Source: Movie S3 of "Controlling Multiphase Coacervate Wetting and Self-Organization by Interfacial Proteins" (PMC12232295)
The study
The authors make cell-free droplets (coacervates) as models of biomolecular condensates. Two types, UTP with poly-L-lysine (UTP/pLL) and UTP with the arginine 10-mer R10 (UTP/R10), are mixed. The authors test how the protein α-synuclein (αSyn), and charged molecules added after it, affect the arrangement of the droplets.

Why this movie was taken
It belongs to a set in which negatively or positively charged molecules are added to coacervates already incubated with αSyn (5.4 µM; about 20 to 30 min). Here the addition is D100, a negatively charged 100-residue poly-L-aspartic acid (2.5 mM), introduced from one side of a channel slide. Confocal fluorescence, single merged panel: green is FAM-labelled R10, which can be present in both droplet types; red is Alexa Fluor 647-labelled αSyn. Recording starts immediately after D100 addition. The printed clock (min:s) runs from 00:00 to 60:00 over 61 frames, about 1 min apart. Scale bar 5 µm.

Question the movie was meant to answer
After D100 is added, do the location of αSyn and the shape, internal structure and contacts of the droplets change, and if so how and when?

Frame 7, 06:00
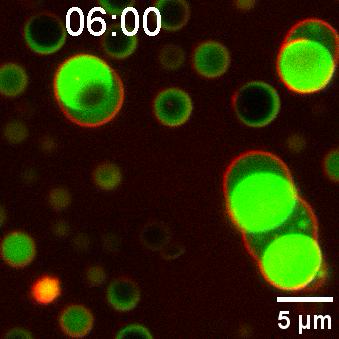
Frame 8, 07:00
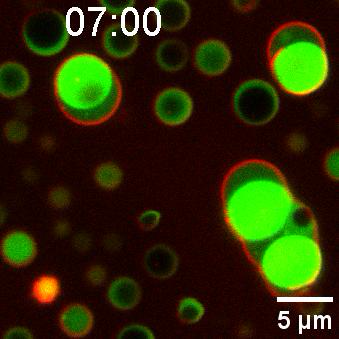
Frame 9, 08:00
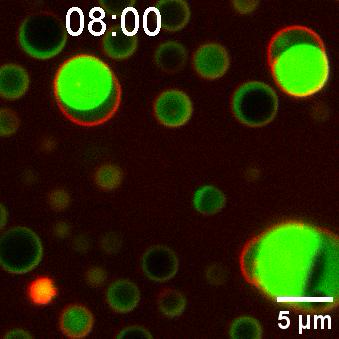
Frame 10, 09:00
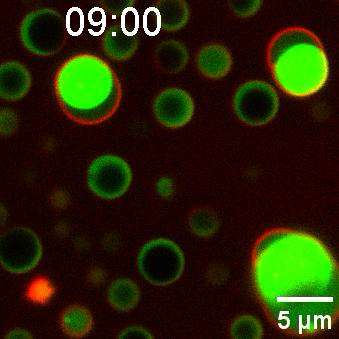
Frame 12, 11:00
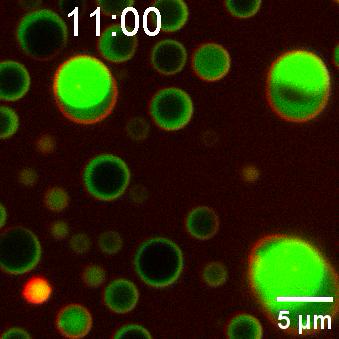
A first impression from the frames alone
Shell lumens exclude αSyn below the solution level for nearly an hour. Seen: shell lumens are darker than the surrounding solution in the αSyn channel from about 06:00 to the end, while the solution stays evenly αSyn-positive. They are also low in R10. A water vacuole open to the solution should reach the solution level of αSyn. Inference: the lumen may be a third, R10-free condensed phase (for example pLL/D100) that rejects acidic αSyn, or a compartment sealed by a wall αSyn cannot cross. The background describes two droplet types and predicts neither.

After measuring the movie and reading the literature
Dark droplet centres are probably dense, not empty
After a strongly negative polymer is added, many droplets have dark centres that hold less α-synuclein than the surrounding liquid; the paper's own account of droplets turning inside out, with a dense polylysine-rich core, explains this better than trapped water, though the core's contents were never labelled.

What is untested comes first: neither D100 nor polylysine is labelled, there is no z-stack, and no bleaching or dextran test. What the dark centres contain is therefore inferred.

What is seen is firm. After D100, a long acidic peptide, small droplets with a green R10 rim and a dark centre fill the field from about 06:00. In 388 of 388 hollow-droplet observations, at 25 of 25 positions, the centre held less α-synuclein signal than the solution. The median centre fell from 17 to 4-5 grey levels while the solution rose from 28 to 40. The late ratio of about 0.12 is an upper limit, because the centre reaches the display floor. The first reader's description needs one correction: in later frames the wall is α-synuclein-poor too, so the whole droplet is a dark disc, as the paper's separate channel shows. Two hollow-scored objects came before 06:00, one of them not darker than solution.

An open water vacuole would match the solution, so it is ruled out for the droplets counted. Between a dense core and a sealed vacuole I favour the dense core, at about 78%. The R10-poor polylysine phase already excludes α-synuclein without D100: most sampled interiors in Movie S1 and 69-71% in Movie S2 are darker than solution, as are about half the lobes early in this movie. The rest were not. Two shells followed kept their lumens for 40 min. I had also leaned on places where the core seems to touch the solution with no wall. Counting weakened that: 4 of 369 body observations, at two positions, and a film of roughly 15-60 nm would be invisible. It does not exclude a sealed compartment.

The source paper already supplies the explanation. It reports that most droplets become depleted of α-synuclein and that D100 causes a phase inversion in which UTP/R10 moves from core to shell, because D100/pLL outlasts UTP/R10 in salt (Table S1). Figures 5c and S13b show this field. Two facts sit awkwardly with salt stability as the sole cause: D100/R10 is more stable still, and polyA, a stronger partner, leaves R10-rich cores (Figure S12a).

The nearest other paper I opened, PMC8894376, describes RNA making hollow condensates while displacing α-synuclein from prion-protein droplets. What remains unpublished is small: the lumen ratio over time, and the rare wall-less arcs. The reader's first branch, a pLL/D100 phase, is thus likely and is the authors' implied account; the sealed-compartment branch remains possible.

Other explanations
Sealed dilute vacuole behind a wall αSyn cannot cross, about 16%: fits low R10 and low αSyn; not excluded by the wall-less arcs (4 of 369 observations, thin film possible). Less likely because lumens are stable for 40 min and pLL-phase exclusion already exists without D100; a bleaching or dextran test is missing. Vacuole open to solution, about 2%: contradicted by 388 of 388 observations. Display, codec or optical shadowing, about 4%: the separate αSyn channel of S13b shows the same discs, but shadowing was not tested.

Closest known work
PMC12232295 (source, opened): same data, reports depletion and inversion; no lumen measurement. PMC8894376 (passages opened): RNA turns prion/α-synuclein droplets into hollow condensates and displaces α-Syn; same polyanion displacement and ring shape, different components. Not opened, search openings only: PMC9828839 (one peptide, two polyanions, multiphase droplets), PMC10870063 (coacervate to vesicle-like), PMC4756681 (vacuoles in polylysine/DNA droplets in an electric field). Left as new: only the lumen ratio over time and the rare wall-less arcs.

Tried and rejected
Fixed-coordinate patches were misplaced and replaced by segmentation. The first control classifier gave only 40-44% of S2 shells darker because it mixed in αSyn rims; deep-interior sampling gave 69-71%; both are reported. Arc scans on frame 7 had doubtful centres and are unused. The wall-less arc, my strongest argument at first, was demoted after counting and a film-thickness estimate. That estimate assumes blur sigma 1-2.5 px; the edge fit gave 2.8-4.2 px because it included wall thickness, and larger blur would hide a thicker film. Volume conservation at the last fusion was not pursued: several neighbours vanish and slice heights are unknown.

